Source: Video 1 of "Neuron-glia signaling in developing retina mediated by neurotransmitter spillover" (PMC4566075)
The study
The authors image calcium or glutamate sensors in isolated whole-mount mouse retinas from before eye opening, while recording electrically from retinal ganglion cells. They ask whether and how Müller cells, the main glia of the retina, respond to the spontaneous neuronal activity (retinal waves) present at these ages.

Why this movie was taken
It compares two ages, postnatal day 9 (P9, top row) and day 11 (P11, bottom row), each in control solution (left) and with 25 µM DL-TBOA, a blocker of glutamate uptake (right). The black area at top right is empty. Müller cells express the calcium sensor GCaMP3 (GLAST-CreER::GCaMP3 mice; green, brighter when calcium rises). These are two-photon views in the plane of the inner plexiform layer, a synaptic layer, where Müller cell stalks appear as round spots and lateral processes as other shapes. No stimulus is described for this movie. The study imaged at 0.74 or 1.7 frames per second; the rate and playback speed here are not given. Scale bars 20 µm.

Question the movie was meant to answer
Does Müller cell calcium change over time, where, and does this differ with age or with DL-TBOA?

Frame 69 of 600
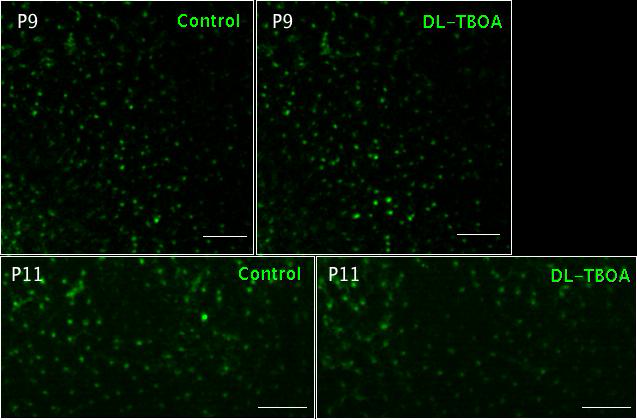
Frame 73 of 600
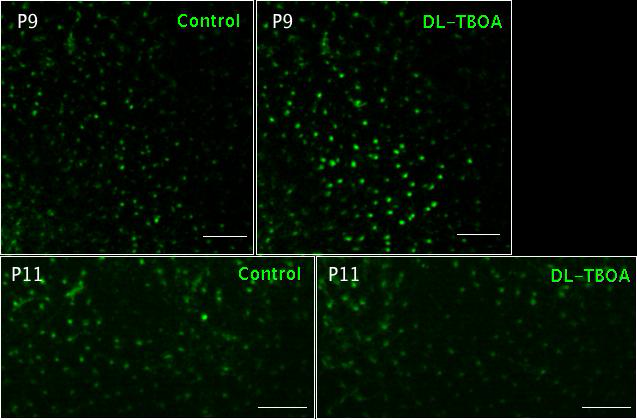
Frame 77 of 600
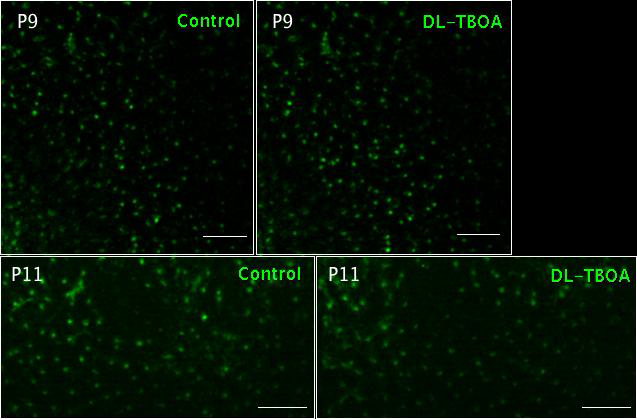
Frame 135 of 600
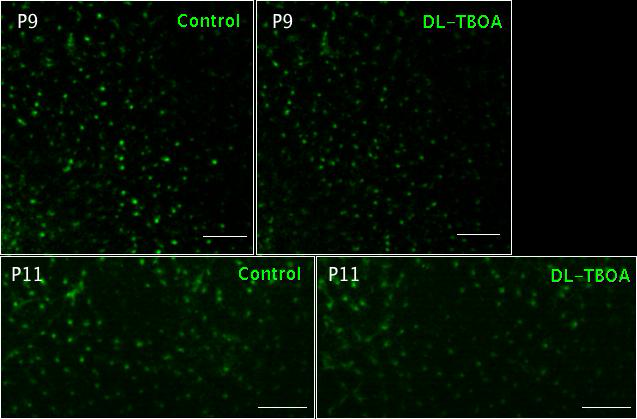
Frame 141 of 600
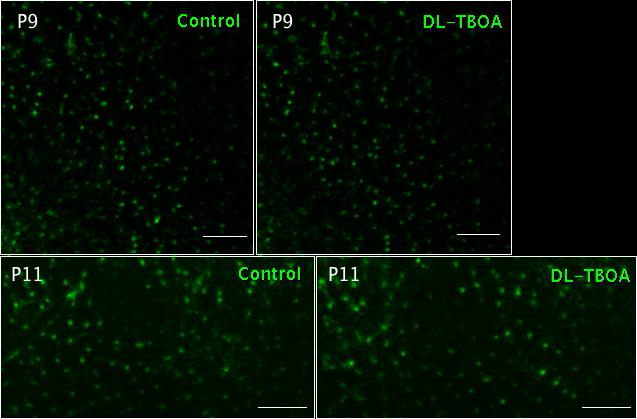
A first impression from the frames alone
A small patch of Müller stalks acts both as a starting point for shared rises and as a site of very long single-cell calcium plateaus. Seen: the stalk bright at the start of P9 DL-TBOA and the stalk bright from about 365 to the end of P9 control sit at the same place. The DL-TBOA cluster that leads the sweeping event at 69-73 lies at or next to this site, as does the small event at 465. At about 513-576 a stalk immediately beside the same position holds high calcium for some 65 frames. Nearby stalks also appear in control events (63, 135, 425) and in the DL-TBOA event at 367. Inference: one micro-site has a lasting high drive or excitability that differs from the rest of the field, for example an unusually active synaptic cluster, primed glial stores, a leaking or damaged cell, or contact with a microglial cell or vessel. It is present without the drug, so DL-TBOA did not create it. The link between plateaus and wave initiation is new to these notes and rests on positions read from one field.

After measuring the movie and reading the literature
Two neighbouring glial stalks hold calcium unusually long
In one nine-day-old mouse retina, two neighbouring Müller glia stalks out of 193 measured held high calcium for 45 to 240 movie frames instead of about three, one of them before any drug, but a similar long rise occurred far away and this spot was not a consistent starting place for the shared flashes.

The wave-start half of this finding fails its main test. In only 2 of 13 shared events do the earliest stalks gather near the site at uncorrected p<0.05, about what many tests would give. In control the site is not early (55th percentile). It is early on average only in DL-TBOA (1st percentile at a 16 px radius, 15th at 44 px), and the radius was chosen afterwards. It clearly leads the large event at 69-73, but not the other large one near 266. The first plateau stalk answers 1 of 7 DL-TBOA events; a different stalk 7 µm away answers all seven.

The plateau half is real. Müller stalks in the P9 field usually rise for about three frames. Of 193 measured, three show a clean step to a sustained level. Stalk A climbs in control at 361-365 to about five times rest and stays there to frame 600. It is high again, or still, at the start of DL-TBOA and falls at about 44. Registration places both on one stalk to about 0.2 µm. Stalk B, 5 µm away, has its own plateau at about 507-587 in DL-TBOA only. The third is 74 µm away in control, so the behaviour is not special to the patch.

DL-TBOA is therefore not required for A's plateau. It may still bear on B's. A's onset is apart from the neighbouring control events, but B's coincides with the small event at 513, so independence from waves is not established. Tissue drift continues in one direction from control to DL-TBOA, and the paper allows ten minutes of perfusion. One plateau through the wash-in is possible, but the interval is not shown.

The file has joins. P9 control is spliced at 300, where the distant plateau is cut, and P11 DL-TBOA is the same 300 frames shown twice. Neither makes the plateaus of A or B.

The cause is untested. A sustained calcium state of individual stalks fits best. Reversible stress from imaging or damage is a serious rival, because there is no viability dye. The spots are somewhat wider than typical stalks, which brightness may explain. That two neighbours share the behaviour has a chance of 1-3% by position alone, but it was noticed before it was tested.

The figures of this experiment (Fig 1, Fig 3, Fig 1 supplement 1) show brief transients and no origin maps. Long plateaus are known in cortical astrocytes (PMC387267). What is new is the setting: a few Müller stalks in one developing retina. No other movie can test it.

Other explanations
(a) Shared local hyperexcitability, such as an active synaptic cluster. For: A and B 5 µm apart (chance of such a pair among 3 or 4 random stalks 1.3-2.6%, but the pairing was noticed first), early rank in DL-TBOA, A-B small-signal correlation 0.34 and 0.30 (96th-98th percentile; near neighbours may share blur). Against: not early in control, A in 1/7 DL-TBOA events, B in 0/6 control events, A-B correlation -0.09 during B's plateau, plateau 74 µm away, 0 unshared brief events at A and B in control; three of four long-signal stalks lying within 45 px of one has a chance of 8.6%. About 15%.
(b) Damage or laser stress to one or two cells. For: isolated, very bright, lasting, near display saturation (raw maxima 237-255). Against: fast full recovery of A. No dye or laser record. About 25% as cause of the plateaus.
(c) A and B are branches of one cell, or B with a lit lateral process. For: elongated shape at 509-530. Against: plateaus at different times, correlation -0.09. About 20%.
(d) Focus or drift. Against: constant centroid, steps in a few frames, nearby stalks unchanged in the A montage. Under 5%.
(e) Not a Müller stalk. Against: the spot is a pre-existing stalk-like spot. Leaves open: half-max areas 22-27 px exceed the median 16 and about match or exceed the 90th percentile of 23 (B 36 px at 515-535); brightness or saturation could enlarge them. About 10%.
(f) Joined or looped frames making A's or B's plateau: excluded.
These overlap, so they do not add to 100%.

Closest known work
Nearest, passages read: PMC387267. Rat cortical astrocytes in vivo: calcium plateaus over 50 s in 52% of cells, mean 160 s, longer with neuronal bursting. Same: long single-glia plateaus distinct from spikes. Different, and all that is left as new: Müller stalks in developing retina, and two neighbours; n = one field.
PMC8806189, passages read: Müller stalks and processes at P9-P12 have wave-associated and spontaneous non-wave transients; no plateau or fixed start site in the passages seen.
PMC4861735, passages read: review; glutamatergic waves are thought to start from coincident fluctuations in nearby bipolar/amacrine cells, not pacemakers.
PMC7177749, passages read: prolonged transients (at least 30 s) in ganglion cells under TRPM3 agonists.
PMC5025778, abstract opening only: stereotyped initiation by bipolar cells in zebrafish.

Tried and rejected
Patch as a general wave start: not supported in 11 of 13 events at uncorrected p<0.05. A first onset measure with a wider window mixed event 85 with the tail of 72; replaced in a check. Plateaus unique to the patch: rejected by (63,19). Wave responses riding on A's plateau: not seen at control 425 and 510 (added 0.14 and 0.07 of base); sensor saturation could hide them. Slow decline at (165,119) and (104,128), flagged as long events, looks like drift or bleaching. Long-event calls in Videos 2-5 were not counted: agonist responses, block changes or a different sensor. P11 DL-TBOA repeats are a loop. Unshared brief events at A and B (3 and 2 in DL-TBOA, 0 in control) are too few. Absolute duration not claimed: 240 frames would be about 141 or 324 s, and 81 frames about 48 or 109 s, at the paper's two rates.

